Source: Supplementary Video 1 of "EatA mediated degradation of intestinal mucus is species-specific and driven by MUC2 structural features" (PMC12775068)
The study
The authors examine EatA, a protease secreted by enterotoxigenic Escherichia coli, and its action on MUC2, the main structural protein of intestinal mucus. They use recombinant proteins, structural modelling and live tissue ex vivo from mice and human donors.

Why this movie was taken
It is part of the ex vivo mucus measurements. Distal colon from a wild-type C57BL/6N mouse is mounted in a horizontal perfusion chamber at 37 °C, and EatA (10 ng/mL) is added on the apical side after a first scan. The single panel shows a confocal z-stack from the side. Cyan is the tissue, stained with the DNA dye Syto9; red is 1 µm fluorescent beads, about the size of bacteria, applied apically to mark the top of the mucus. The mucus itself is not labelled, so the bead-to-tissue distance serves as the readout. The printed clock runs from 0:00 to 21:36, apparently min:s; 17 frames. The methods give 3–5 min between stacks, so the exact interval here is unsure. Scale bar 50 µm.

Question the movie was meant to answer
How are the beads positioned relative to the tissue surface over time in wild-type mouse colon with EatA present, and does this change?

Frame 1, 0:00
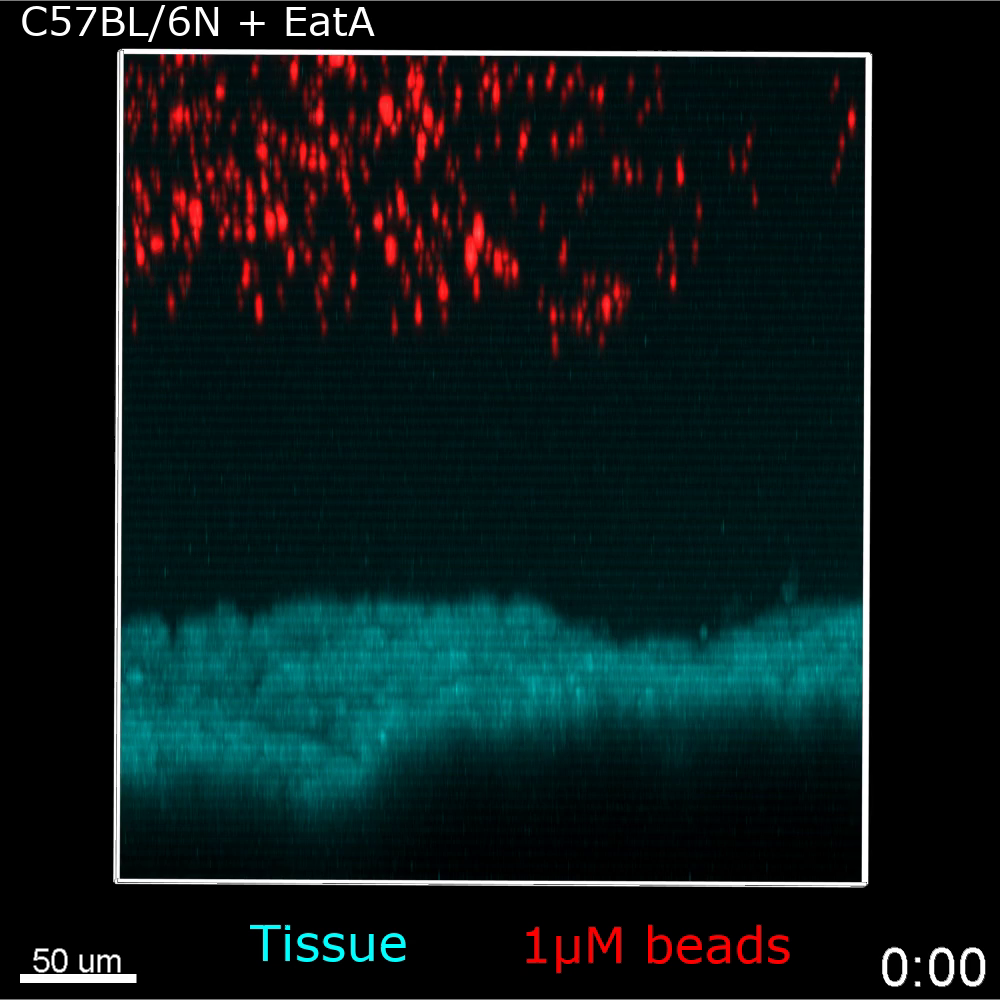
The distal colon is keeping bacteria-sized particles away from its epithelium, with a barrier seen here only as empty space. Goblet cells secrete MUC2, which expands into a hydrated, crosslinked polymer network. In mouse distal colon, other work shows this network forming an attached inner layer with pores too small for bacteria, continually renewed from below and loosened by proteases on its luminal side. EatA is a secreted bacterial protease that acts on MUC2, so the experiment asks whether cutting this scaffold lets beads move toward the cells.

At this first scan, presumably the baseline before EatA, the barrier is excluding beads. The lowest beads stop roughly 110–120 µm above the Syto9-stained epithelium, and none lie in the gap or on the tissue. Because beads are denser than buffer and would normally settle, a gap this deep implies that unlabelled gel is holding them up. The beads are spread over 100 µm or more in height rather than resting on one sharp surface. That may mean some have entered looser outer mucus, or that the side view stacks an uneven mucus surface through its depth; some could still be settling. The tissue surface is continuous, with shallow folds that are probably the normal mucosal relief around crypts.

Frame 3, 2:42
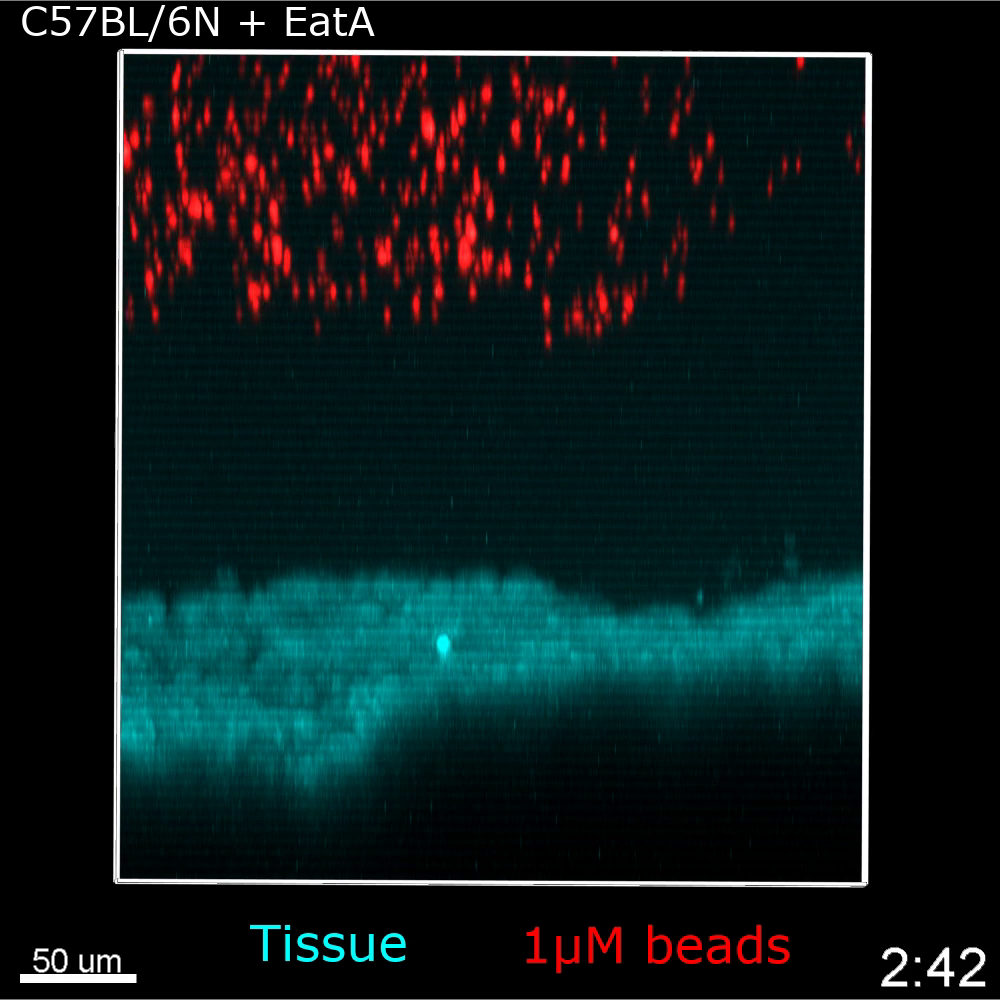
The bead-excluding barrier is still working, but the space it holds open is starting to narrow. The lowest beads are now roughly 100–105 µm above the epithelium, about 10 µm closer than at baseline, and none has crossed the gap.

Most of this change comes from the tissue, which rises while the lowest beads barely move. It does not rise as a rigid block: most of the surface comes up about 11 µm, but the floor of the shallow hollow comes up about 14 µm, so the fold begins to flatten. Focus drift would lift everything equally, beads included, so the explant itself is probably relaxing or swelling and pressing into its mucus, perhaps with some drift on top. EatA cutting MUC2 and letting beads sink through a loosening upper gel could contribute, but this early, settling or gel compaction fits equally well.

Some beads in the cloud appear lower, as if still settling, although individual beads are hard to follow. One intensely Syto9-stained spot appears within the tissue and persists, possibly a dying cell with condensed DNA.

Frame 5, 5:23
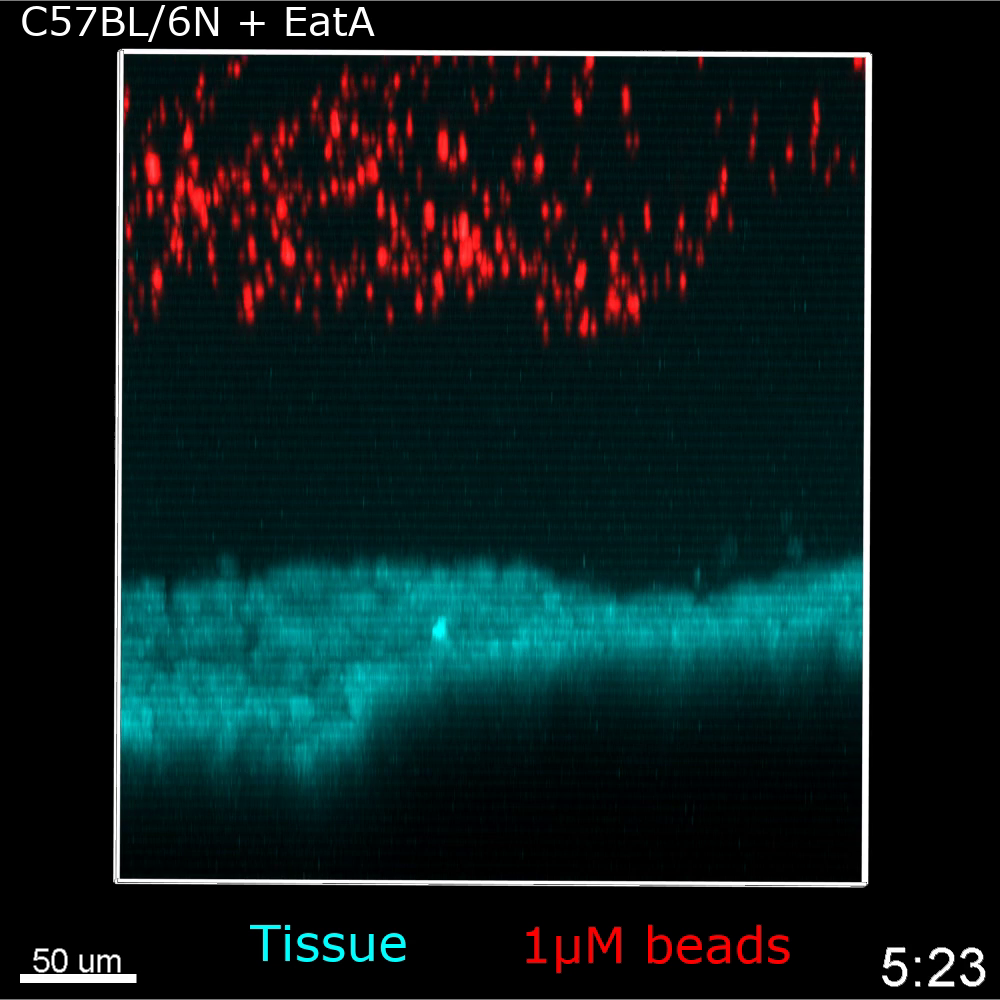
The mucus still excludes every bead, but the bead-to-tissue gap has narrowed a little more over most of the field and is now about 100 µm at its shallowest. The epithelium and the bright Syto9 spot inside it have risen together by roughly 6 µm, while the lowest beads have hardly moved.

The hollow in the mucosal surface has again risen slightly more than the tissue around it, about 21 µm since the start against about 16 µm, so the fold is shallower. Drift alone cannot reshape the tissue, which favours the explant relaxing or swelling and compressing the gel; early MUC2 cleavage by EatA could contribute but is not demonstrated.

Higher up, the bead cloud is thinning and concentrating toward its lower limit. One recognisable bead pair sank about 7 µm, close to what free 1 µm polystyrene beads would do if the clock is right. Sinking beads above stationary ones suggest that the lower beads have reached a resisting gel while the upper ones are still settling in fluid or loose mucus. The lowest-bead boundary also climbs sharply to one side, more than the tissue does, so the gel surface is probably uneven.

The epithelium remains continuous, with faint Syto9-positive material just above it, perhaps shed cells.

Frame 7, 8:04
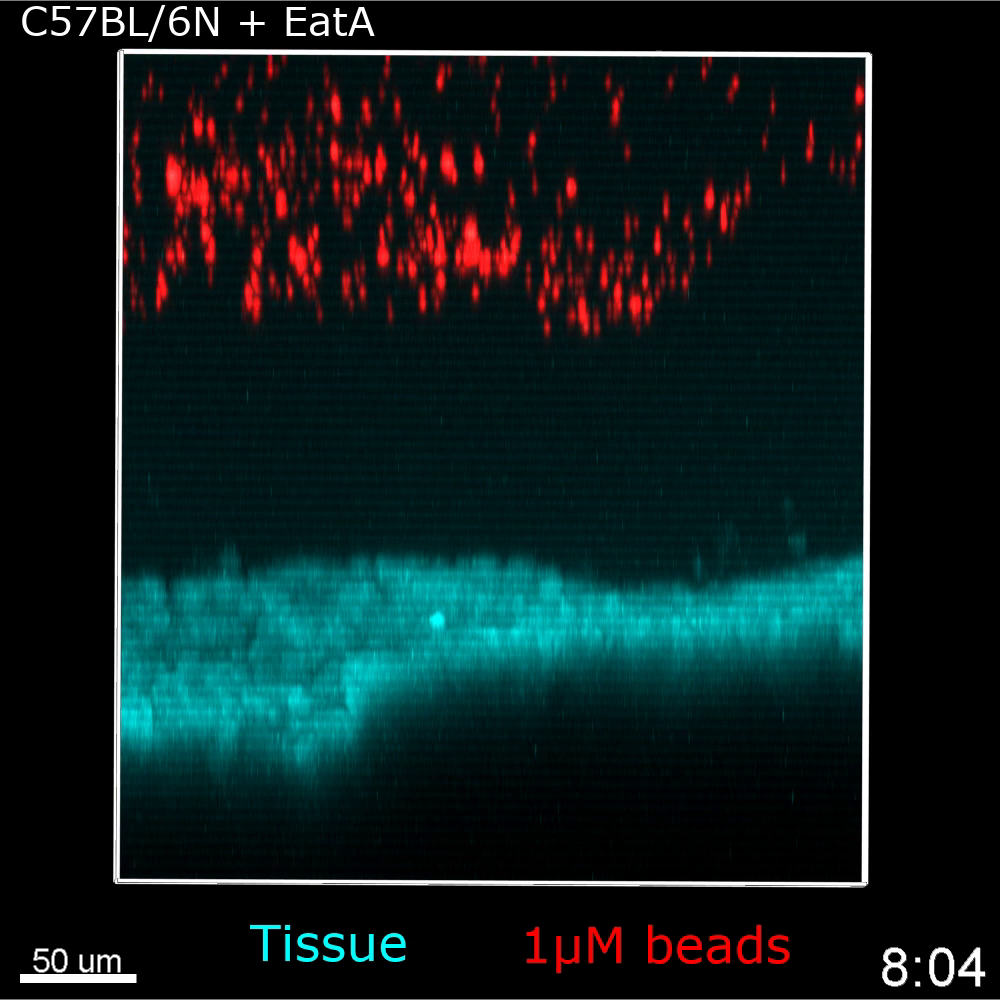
The mucus still holds as a barrier, and its thinning has slowed. The shallowest bead-to-tissue gap stays near 100 µm, with no beads entering it. The epithelium and its bright Syto9 spot have risen another 2–3 µm, but this time the lowest beads have moved up by 1–2 µm too. This shared movement fits beads held in gel coupled to the tissue, though focus drift would look the same.

The bead cloud now separates into two behaviours. Recognisable clumps along its lower limit keep their arrangement, as expected if the gel supports them. Above them, a bead pair has sunk about 7 µm and spread apart, near the free-settling rate, so it is probably in fluid or very loose mucus. The cloud keeps thinning from above.

The faint Syto9-positive material over the epithelium rises with it, so it is probably attached or trapped in mucus. If EatA is cutting MUC2, the cleavage has not yet opened the network to bacteria-sized particles.

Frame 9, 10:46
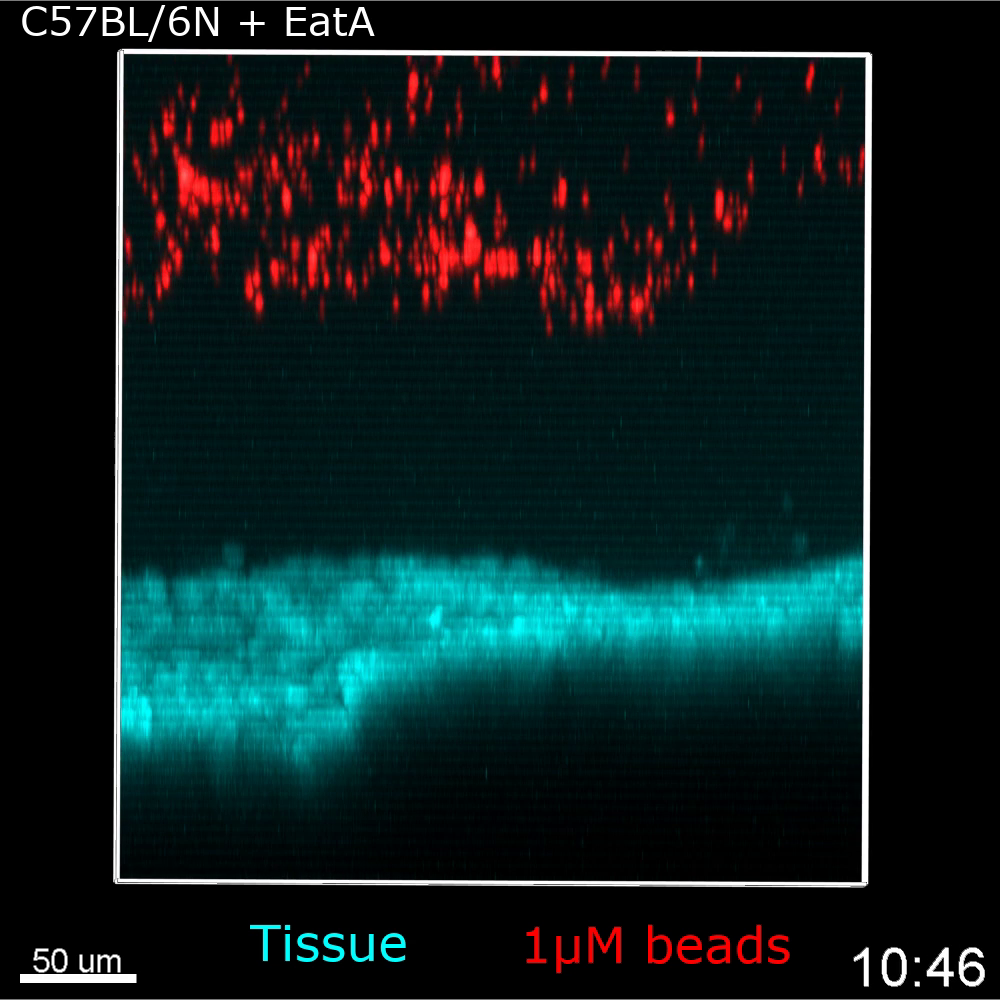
The mucus barrier is holding steady over this interval. The shallowest bead-to-tissue gap is about 102–104 µm, no smaller than before, and no bead enters it. The epithelium has almost stopped rising, by about 1 µm, and the gap has stopped narrowing with it. That favours movement of the tissue as a major part of the earlier approach, and gives no sign yet of EatA progressively dissolving MUC2.

Beads along the lower limit keep their heights to within about 1 µm, so the gel still carries them. I would revise my simple two-zone picture: a large clump some 40–50 µm above the lower limit has also held its height, shifting sideways by only about 4 µm. It probably rests on a higher part of an uneven mucus surface or is caught in looser gel. Nearby, the bead pair followed earlier has apparently sunk another 7–8 µm, so some beads are still settling.

Syto9 staining is brighter in parts of the tissue, from dye uptake or imaging, but the epithelium remains continuous.

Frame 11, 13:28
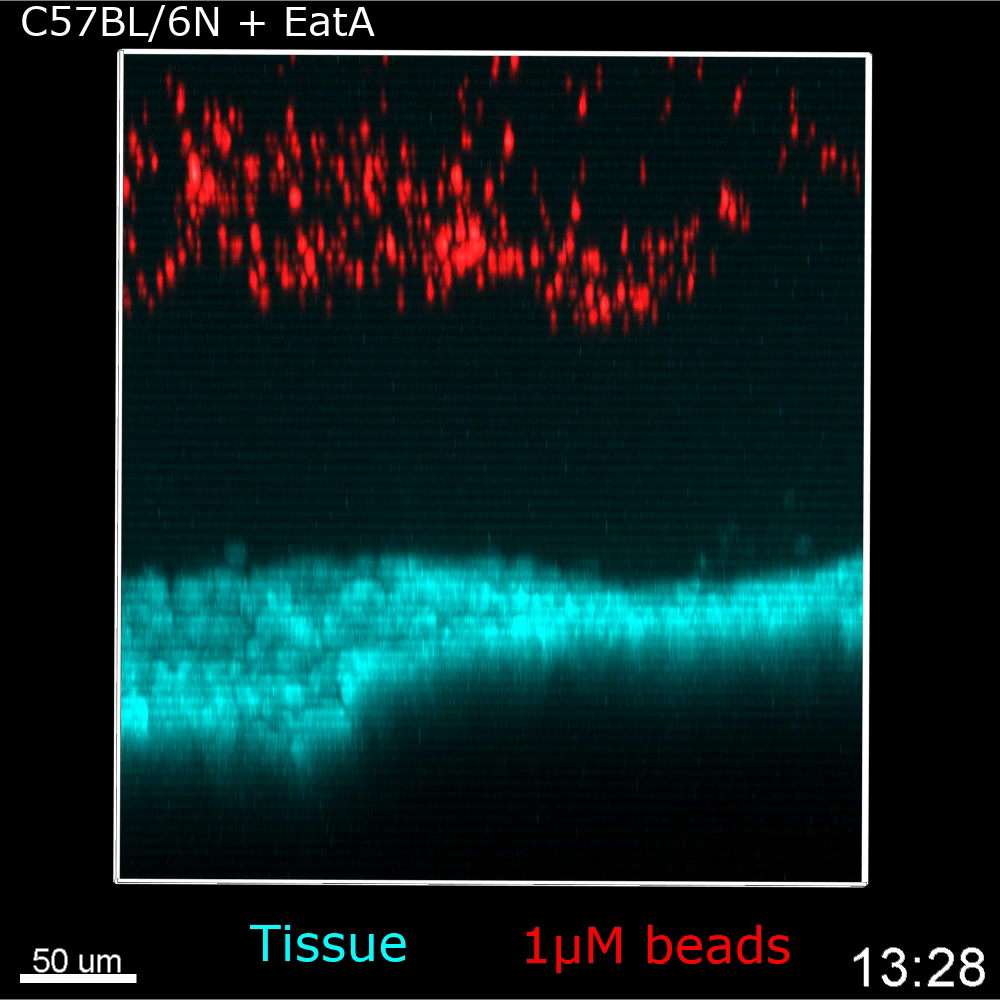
The mucus barrier is still holding: the shallowest bead-to-tissue gap is about 106 µm, if anything slightly wider, and no bead enters it. The epithelium stays at the same height to within about 1 µm, while the recognisable beads along the lower limit hold or rise by about 1 µm. With the tissue still, a progressively dissolving gel should let these supported beads sink. They don't, so any MUC2 cleavage by EatA has not yet visibly collapsed the gel under them.

The beads drift about 2–3 µm sideways and the tissue mostly less than 1 µm, which could reflect slight gel shear or sample drift. Meanwhile, one isolated bead pair sinks another 7–8 µm, and the central beads have gathered into a denser clump without getting closer to the tissue. Beads are probably still collecting on an uneven, resisting mucus surface.

Syto9 signal strengthens across much of the epithelium, probably as dye keeps entering. The bright spot I suggested might be a dying cell has faded into its surroundings, so that identification is weaker.

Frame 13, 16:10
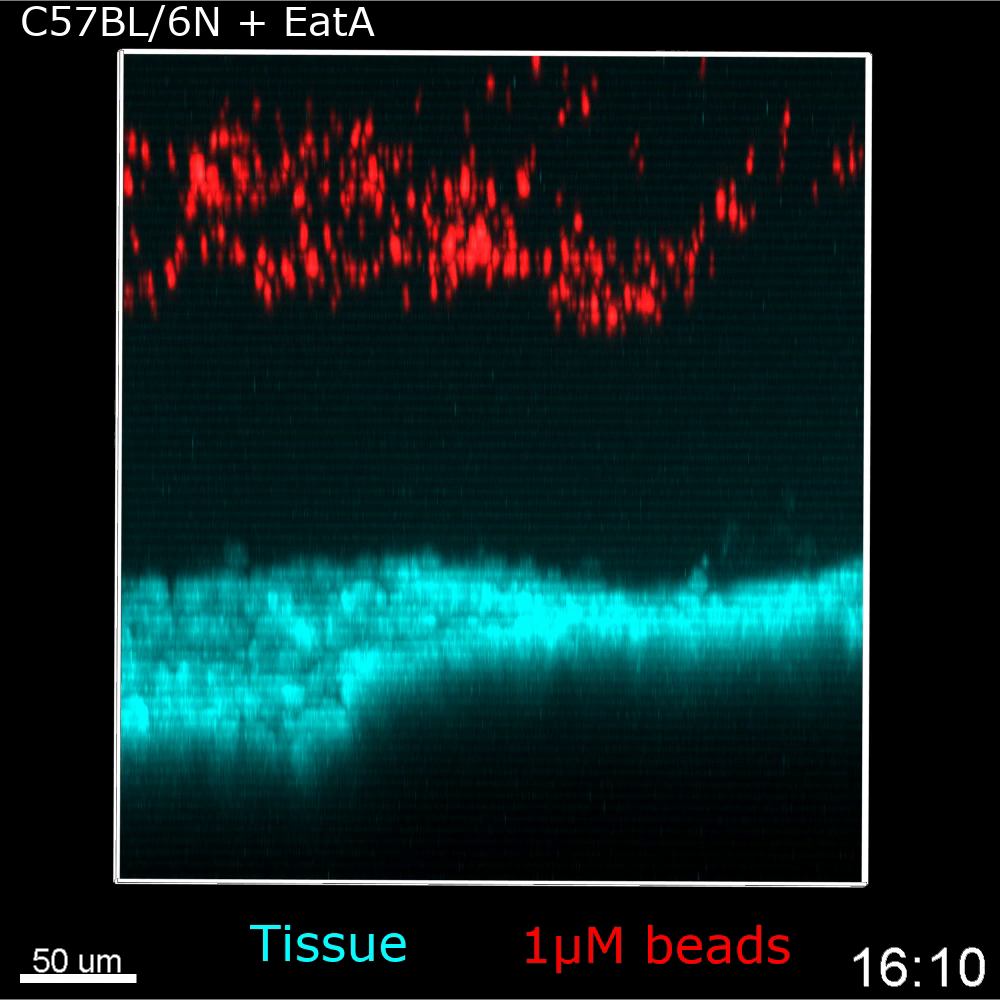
The mucus goes on carrying the beads well clear of the cells. The shallowest bead-to-tissue gap is about 107–108 µm and nothing enters it; the epithelium sinks by only about 1 µm and the lowest beads shift by no more than that. EatA has produced no visible collapse of the MUC2 network or opening to bacteria-sized particles, although cleavage that leaves enough crosslinks to hold beads would not show.

What changes is above the gel. The upper fringe of the cloud clears and the central clump gains beads, so settling is probably still delivering them. On one side, a large upper clump keeps its height, and the space between it and the lower band has become clearer. That strengthens the reading of an uneven supporting surface, or of beads caught in looser gel.

On the epithelium, a small Syto9-positive protrusion in the hollow has brightened about twofold, more than the tissue around it, with faint strands above it. It could be a cell being shed or DNA held in mucus, but the surrounding cell layer stays continuous.

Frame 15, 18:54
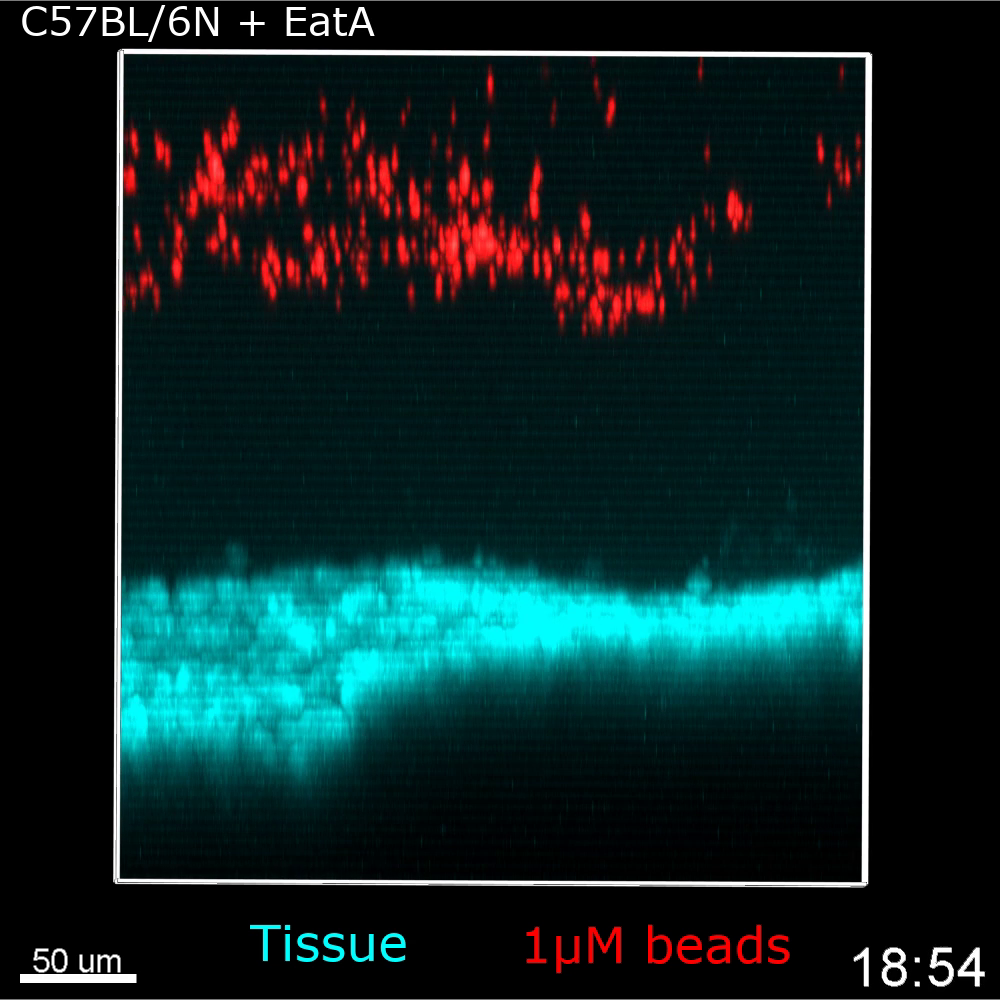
The mucus is still holding beads off the epithelium. The shallowest gap is about 109 µm, no bead enters it, and the tissue surface sinks by about 1–2 µm while the lowest beads stay put. With EatA present for longer, the remaining MUC2 network still supports bacteria-sized particles, though partial cleavage would not show.

The beads' sideways movement suggests how they are held. The tissue and lowest beads shift by about 2 µm or less, and the large upper clump on one side roughly 4–5 µm while keeping its height. Far above, one isolated bead travels about 10 µm sideways, while another at similar height stays within about 1 µm instead of settling. So loose strands of mucus, or something else unlabelled, probably hold some beads high above the main support, with slowly moving fluid between. The top of the cloud has almost stopped clearing.

At 17:32 a rounded Syto9-positive body about 12 µm wide bulges from the epithelium, and by 18:54 it has dimmed and shrunk to a low bump. It may be a cell being extruded, or a brief tissue movement. The other protrusion in the hollow remains attached, and the layer stays continuous.

